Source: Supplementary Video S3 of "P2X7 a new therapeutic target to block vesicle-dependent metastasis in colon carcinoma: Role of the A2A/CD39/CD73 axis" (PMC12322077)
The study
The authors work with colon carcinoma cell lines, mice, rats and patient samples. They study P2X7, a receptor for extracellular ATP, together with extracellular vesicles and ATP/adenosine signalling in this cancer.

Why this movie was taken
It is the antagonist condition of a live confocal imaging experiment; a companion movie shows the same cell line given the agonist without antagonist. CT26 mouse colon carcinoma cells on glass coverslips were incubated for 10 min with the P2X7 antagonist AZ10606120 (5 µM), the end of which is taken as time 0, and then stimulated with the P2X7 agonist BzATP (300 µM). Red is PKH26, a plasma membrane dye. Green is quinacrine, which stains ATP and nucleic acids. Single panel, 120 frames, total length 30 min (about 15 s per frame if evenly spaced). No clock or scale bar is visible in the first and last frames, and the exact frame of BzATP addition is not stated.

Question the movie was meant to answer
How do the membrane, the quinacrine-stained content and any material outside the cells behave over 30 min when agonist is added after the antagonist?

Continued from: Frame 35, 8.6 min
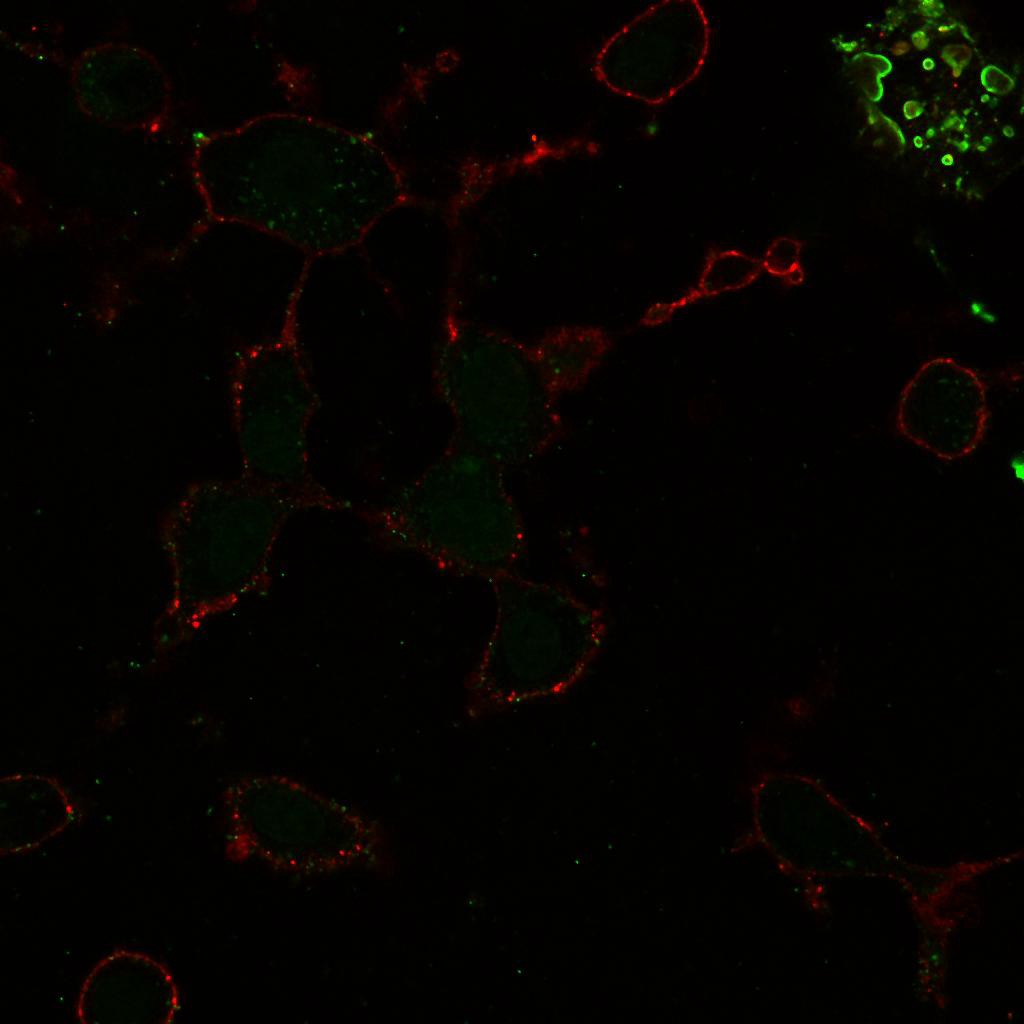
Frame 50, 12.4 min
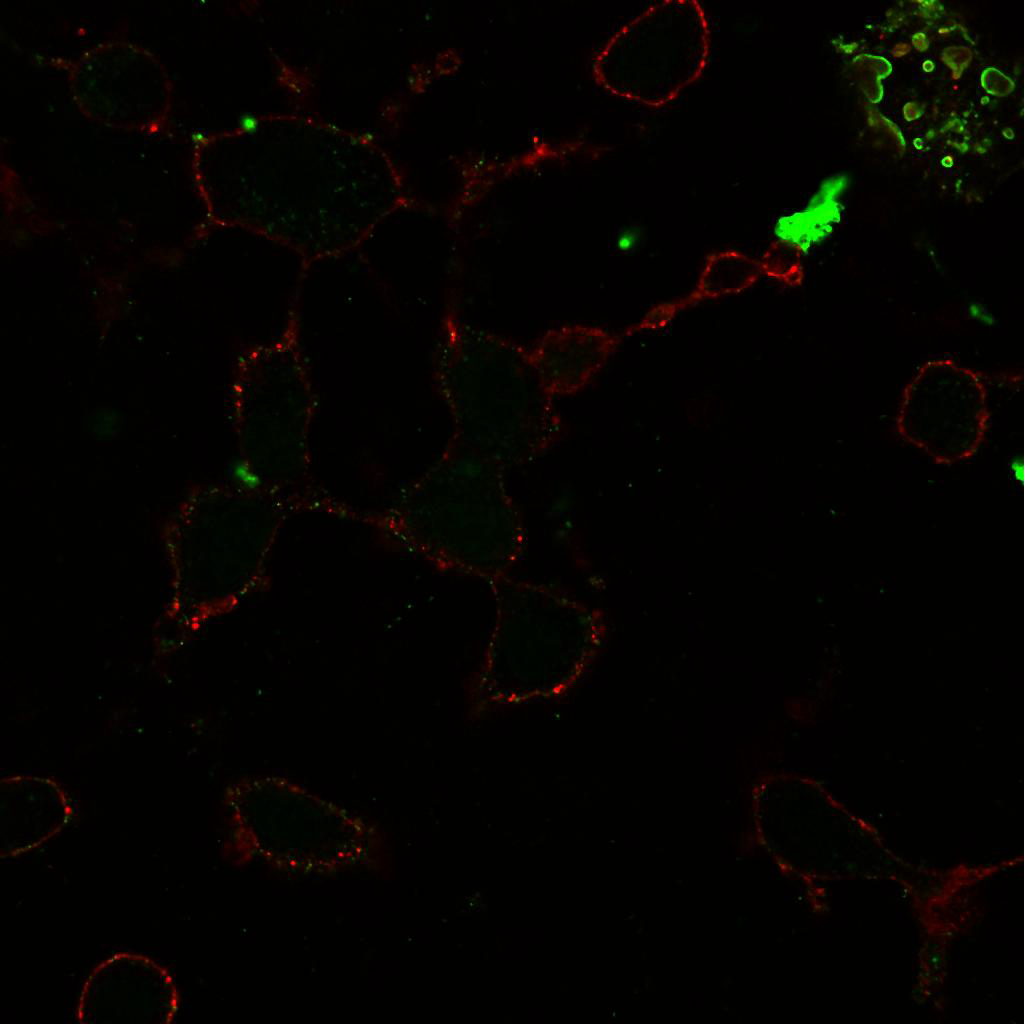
The CT26 cells still show no strong P2X7-type response: they neither bleb nor swell, and PKH26 outlines stay continuous. Nuclear quinacrine halves again and then levels off near a twentieth of its starting value from about 10 minutes, so the loss is essentially complete.

What changes is the material around them. A large quinacrine-rich mass without a PKH26 outline comes in as a faint blur at 8.8 minutes beside the smaller nucleus-free piece, is bright by 9.1 and compact by 9.8, then stays put. Going from blur to sharp fits sinking from above, and it is larger than that piece, which remains intact, so it was probably not released from it. Smaller bodies come to rest between the left pair by 10.6 minutes and on the large cell's edge by 11.6. Settling nucleic-acid-rich debris or dye precipitate fits better than ATP release or membrane vesicle shedding.

The lobe beside the upper middle-cluster cell now joins the nucleus-free pieces through a continuous PKH26 strand. Those pieces are therefore more likely swellings along a cell's process than loose fragments, with the link growing or coming into focus.

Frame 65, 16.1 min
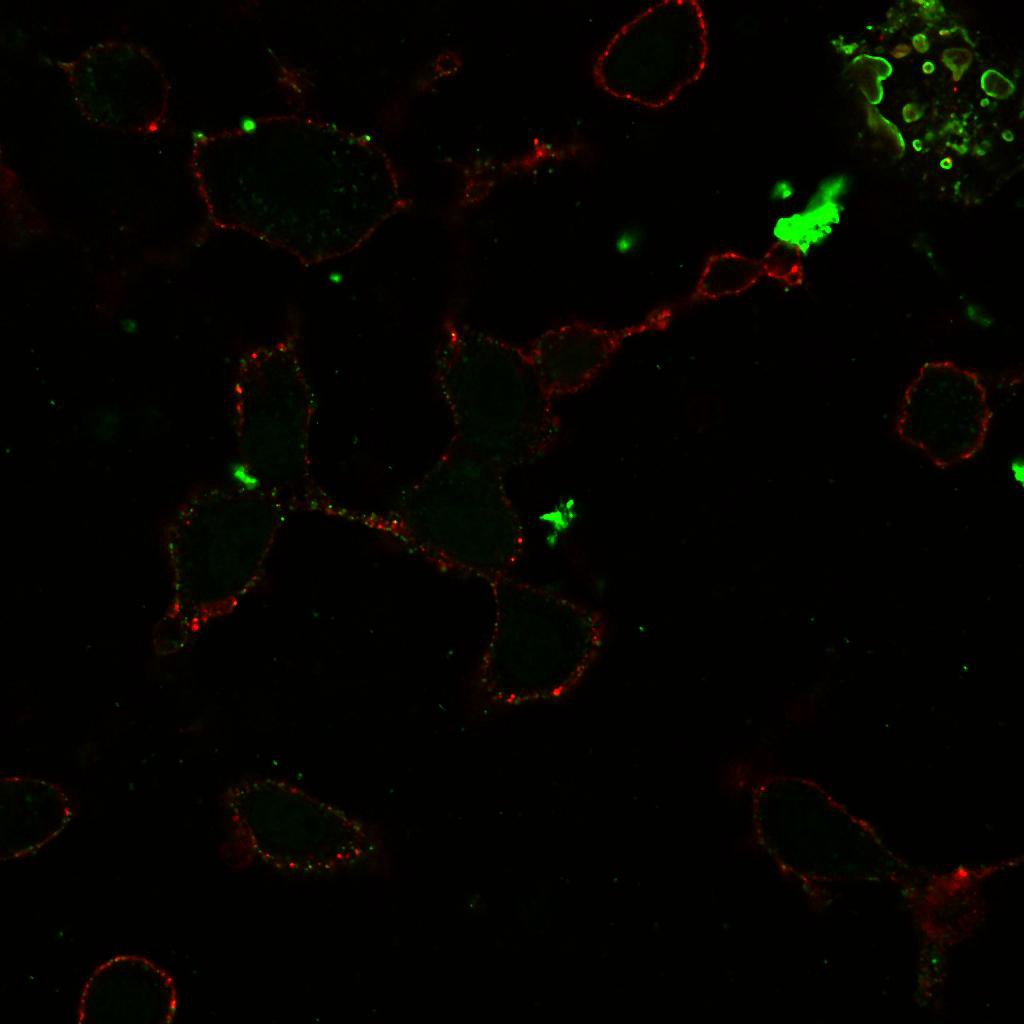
The CT26 cells still keep continuous outlines without swelling or widespread blebbing, so there is no strong P2X7-type response as the quinacrine-stained material outside them increases. Their quinacrine has stopped falling: nuclear signal bottoms out at about a twentieth of its starting level and edges up by 16 minutes. In the agonist-alone movie the nuclei regain nearly all their signal by about this time, so the two conditions now differ clearly.

A ragged aggregate appears beside the lower middle-cluster cell by 13.1 minutes, where only faint haze showed before, then barely changes. A smaller body joins the large mass by 14.1 minutes and also stays. Both lack a PKH26 rim, and the neighbouring cell neither shrinks nor opens, so they more likely settled into the focal plane than were secreted. Smaller specks come and go, which suggests drift.

The strand from the large cell to the left pair fades, while the bridge from that pair to the middle cluster gains PKH26 and quinacrine puncta. Local retraction and vesicle movement could explain this, as could a slight tilt or focus change. At the lower left-pair cell's tip PKH26 resolves a small ring, either a single bleb or folded membrane, and a diffuse PKH26 bulge appears at one end of the elongated cell to the lower right; neither amounts to generalized blebbing.

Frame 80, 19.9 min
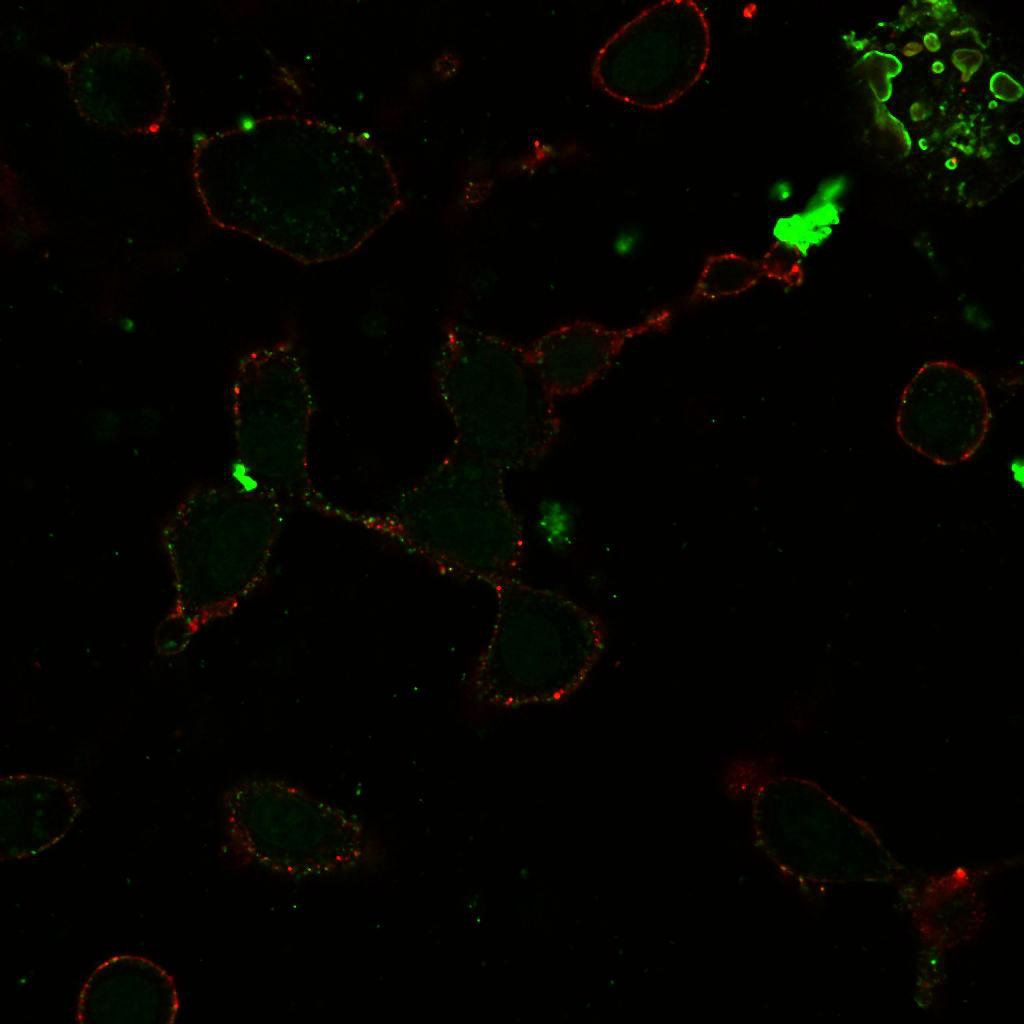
The CT26 cells remain intact, with continuous PKH26 outlines and no swelling or widespread blebbing, so they still show no strong P2X7-type response. Their nuclear quinacrine has nearly doubled from its low point, though only to about a tenth of the starting level. Bleaching cannot reverse, so some dye is returning or the focal plane is rising; the fainter ragged membrane between cells and a nucleus now emerging in the puncta-rich right-hand rounded cell favour at least some rise.

The aggregate beside the lower middle-cluster cell turns from compact and bright to dim and granular between 16.6 and 17.4 minutes, then holds. The large mass barely changes, so this is local: the aggregate probably loosened or tipped partly out of focus. The neighbouring cell's edge does not respond, which argues against uptake. Free quinacrine specks become roughly twice as numerous in the cell-free areas, yet each changes place between frames and none is seen leaving a cell, so drifting material is as likely as vesicle release.

The small ring at the lower left-pair cell's tip persists without visible detachment. The PKH26-rich cap at the tip of the elongated cell to the lower right becomes clearer, perhaps a ruffle or membrane entering focus.

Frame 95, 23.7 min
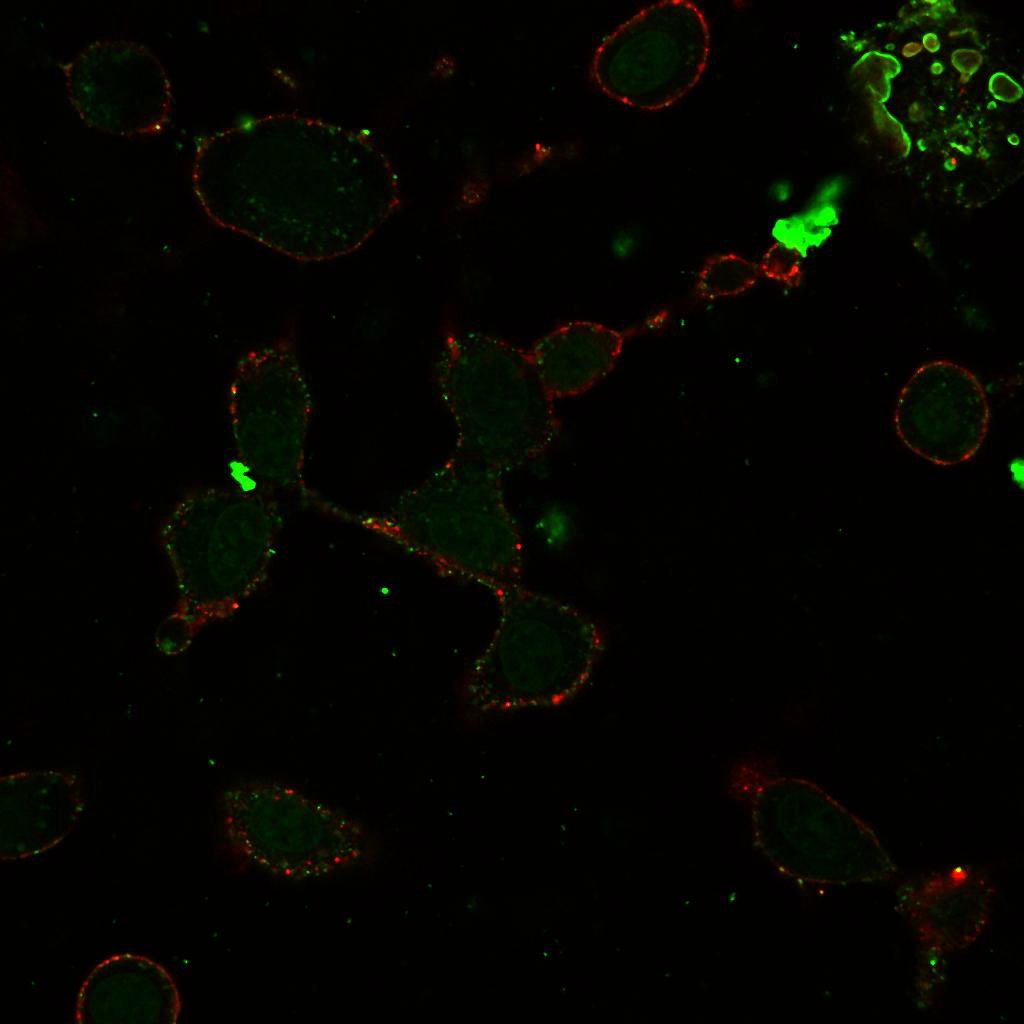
The CT26 cells still neither swell nor bleb broadly, and their PKH26 outlines stay continuous, so no strong P2X7-type response has emerged by 23.7 minutes. Nuclear quinacrine keeps climbing, to about a sixth of its starting level, which argues against continuing dye loss.

The lobe beside the upper middle-cluster cell rounds off and now holds an oval, evenly stained body that looks like a nucleus, so it is probably a small cell of its own rather than a protrusion of its neighbour. Its PKH26 strand toward the nucleus-free swellings fades, leaving a gap, and the bridge to the left pair thins and shows fewer puncta, while the smaller swelling resolves into a cleaner ring. A higher focal plane explains this combination best, because thin processes near the glass would drop out while rounder bodies are cut through the middle; real retraction remains possible. The large mass becomes patchier inside without spreading, which fits the same shift.

Quinacrine within the left pair's small ring favours a cytoplasm-filled protrusion over a simple membrane fold. Free specks stay numerous but change from frame to frame without visible budding, so they do not establish vesicle release.

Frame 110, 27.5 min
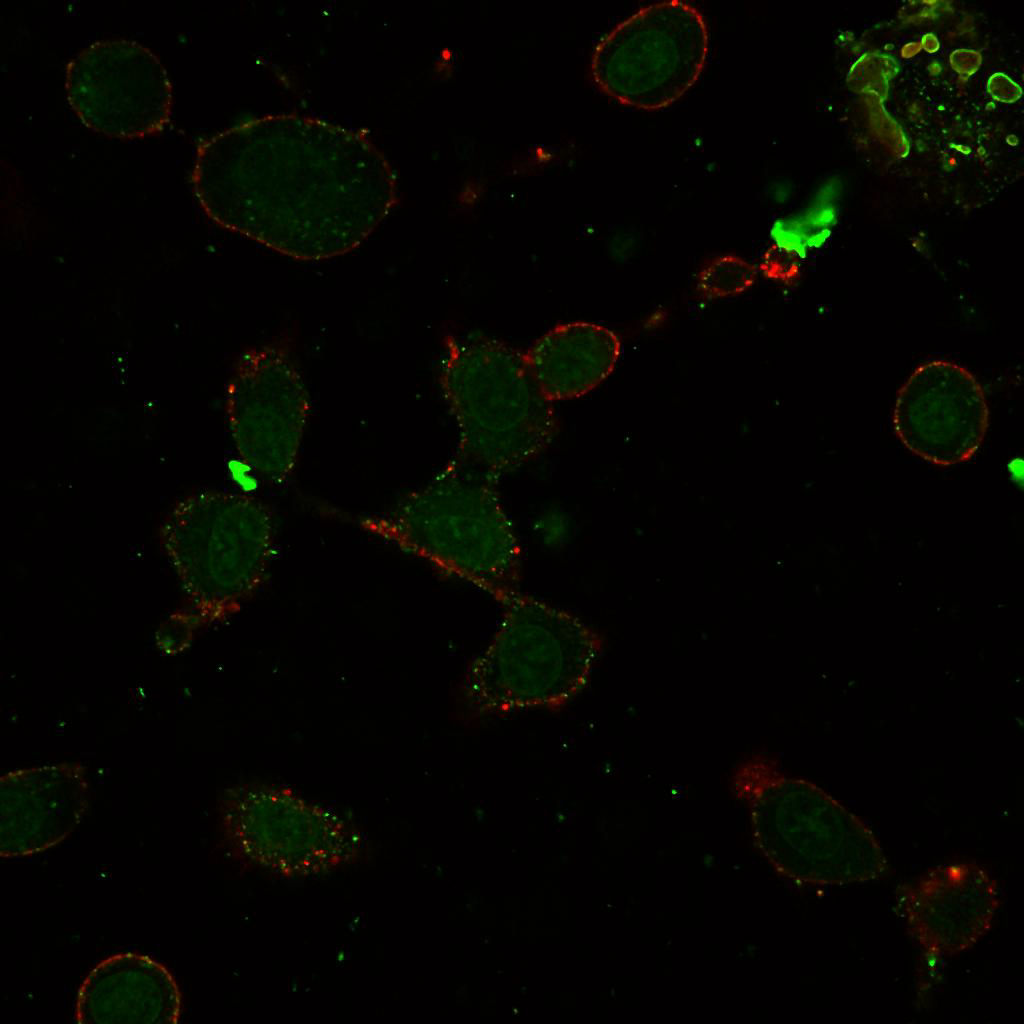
The CT26 cells still neither swell nor bleb broadly, and PKH26 outlines their intact edges, so no strong P2X7-type response has appeared by 27.5 minutes. The rise in nuclear quinacrine quickens after about 25 minutes, from roughly a sixth to more than a quarter of the starting level, in the middle cluster, left pair and rounded cells alike.

The small cell beside the upper middle-cluster cell now shows a clear nucleus with brighter spots inside a complete PKH26 outline, and the right-hand rounded cell, once only puncta, is cut through its nucleus. Meanwhile the bridge to the left pair keeps fading, the large mass loses its upper part, leaving two thinner pieces around a dark gap, and the dead-looking cell's sheets dim. Nuclei appearing as thin processes and debris fade fits a rising focal plane, though cells could also be taking dye back up, or puncta leaking some into the cytosol. The mass may be loosening too, but no fragments are seen leaving it.

Free quinacrine specks are no more numerous than they have been since about 21 minutes. They change position between frames and none is seen budding, so vesicle release remains unproven.

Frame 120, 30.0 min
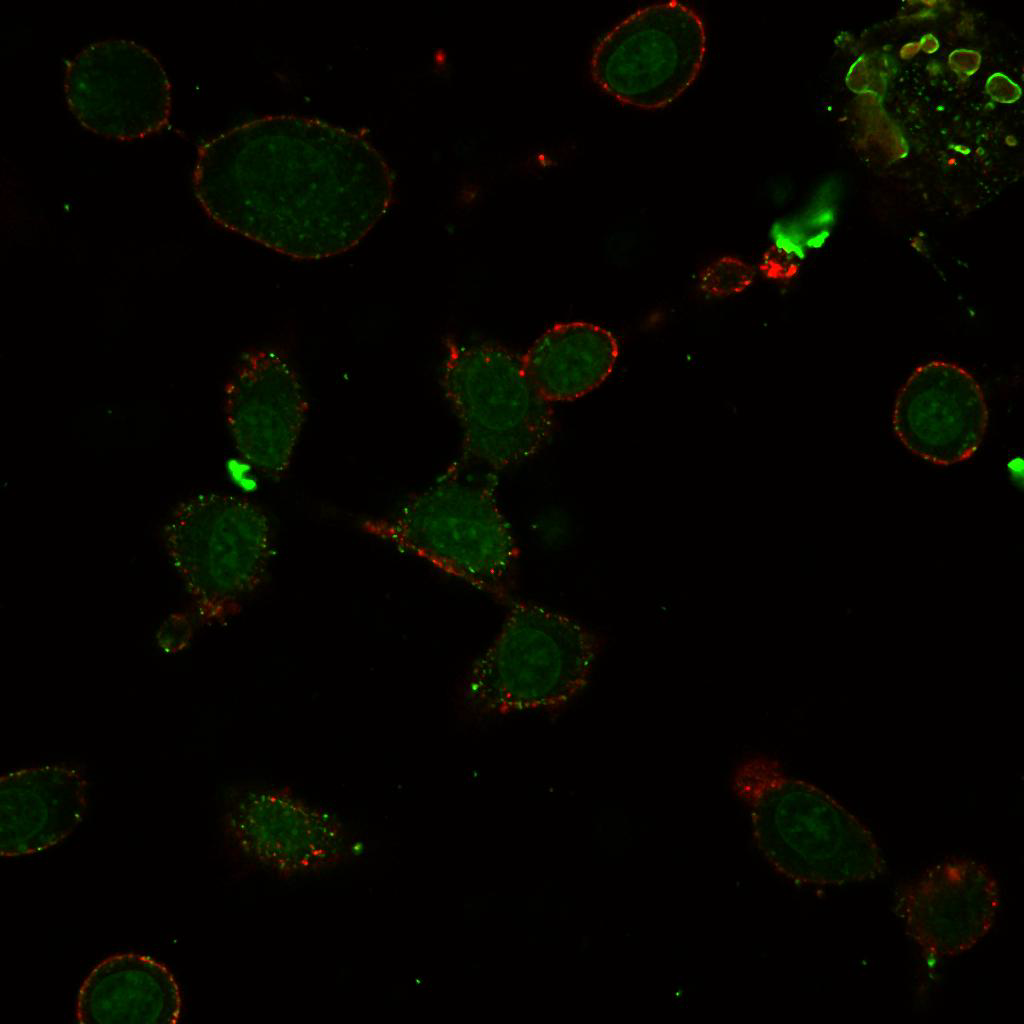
The CT26 cells end the 30 minutes intact and attached, with continuous PKH26 outlines and no swelling or widespread blebbing. This fits P2X7 being blocked but does not prove it, because the cells given agonist alone also finish without rupture or generalized blebbing. Nuclear quinacrine reaches about a third of its starting level, against full recovery with agonist alone, so the clearest contrast between the two movies lies in the dye and not in the membrane.

Free quinacrine specks become sparser in the last minute or two after staying numerous from about 21 minutes, so they are not steadily accumulating release. Two bright bodies do stay, at the tip of the lower-left puncta-rich cell from 27.7 minutes and at the edge of the lower middle-cluster cell from 29.2; drifting specks sticking there are likelier than budding, though vesicles emerging from the cells cannot be excluded.

The smaller swelling loses its upper PKH26 arc, leaving a dense basal clump, as the large mass beside it blurs and the bridge to the left pair nearly vanishes. A continuing focus shift probably contributes, with local membrane collapse possible.

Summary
CT26 cells carry P2X7, an ATP-gated channel whose strong activation can drive blebbing, vesicle shedding and ATP release in other cells. AZ10606120, which binds an allosteric pocket on the receptor (PMC5429621), should limit its response to BzATP. Through 30 minutes, most cells stay attached with largely continuous PKH26 outlines and no rupture or widespread blebbing. Spikes and thin processes become sparse and edges smoother. Much of this is probably a rising focal plane: a nucleus comes into view in the right-hand rounded cell, and the lobe beside the upper middle-cluster cell proves to hold what looks like a nucleus, so it is probably a small cell and not a swelling. Some true retraction remains possible.

Nuclear quinacrine starts to fall at about 4.5 minutes, is near 40% of its start by 5.5, 10% by 8.6 and 5% by 10 to 13, then climbs slowly from about 16 minutes, faster after 25, to about a third. Large quinacrine-rich bodies arrive from 8.8 minutes, probably by settling. A dead-looking cell already at the border slides in during a jolt of the field at 1.3 to 2.0 minutes, so its lysis is not witnessed.

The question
The movie answers partly. The membranes show no gross rupture or generalized blebbing, but neither do those in the agonist-alone movie, so this absence cannot be credited to the antagonist. Quinacrine falls at nearly the same time in both movies, so the fall is not caused by block. The later course differs: with agonist alone the nuclei keep about a quarter of their signal and recover fully by about 16 minutes, whereas here they fall lower and recover only partly. Material outside the cells differs too: bright specks flood the medium within about a minute of the fall with agonist alone, but here increase slowly, roughly doubling between 13 and 21 minutes, hold, and thin out at the end. Fewer specks would fit less P2X7-driven release, but no budding is visible and each condition is one field. ATP release can be neither shown nor excluded, because the dye also reports nucleic acids and acidic compartments (quinacrine granules were lysosomes in cochlear marginal cells, PMC4750035). The BzATP addition time and an antagonist-only control are still needed.

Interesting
First, quinacrine drops suddenly in both conditions while the dead-looking cell in the same field stays bright, so bleaching is a poor explanation. Dilution by added fluid, or complexes between cationic quinacrine and anionic BzATP, could explain it. The shared timing is clear, but the cause is a guess. Test with logged addition, vehicle, and a cell-free dye-plus-BzATP mixture.

Second, recovery and free specks differ between the movies. Blocked P2X7 might limit dye re-entry and vesicle shedding, or the two dishes may have received different amounts of dye or precipitate. With agonist alone the specks appear across the whole medium, far from cells, and vanish as the nuclei regain signal, which makes precipitate a serious rival. Confidence in a P2X7 effect is low. Test with replicate fields, P2X7 knockout cells, a vesicle marker and luciferase-measured ATP.

Third, the right-hand rounded cell has bright puncta at 2.0 minutes but mostly nuclear and diffuse quinacrine at 30. Puncta and cytoplasm fade together by 12 minutes, before any nucleus is seen, so the early loss is not selective for granules; the later nuclear pattern probably reflects a higher optical section, with lost acidity or leakage still possible. Test with z-stacks and a lysosomal pH probe.

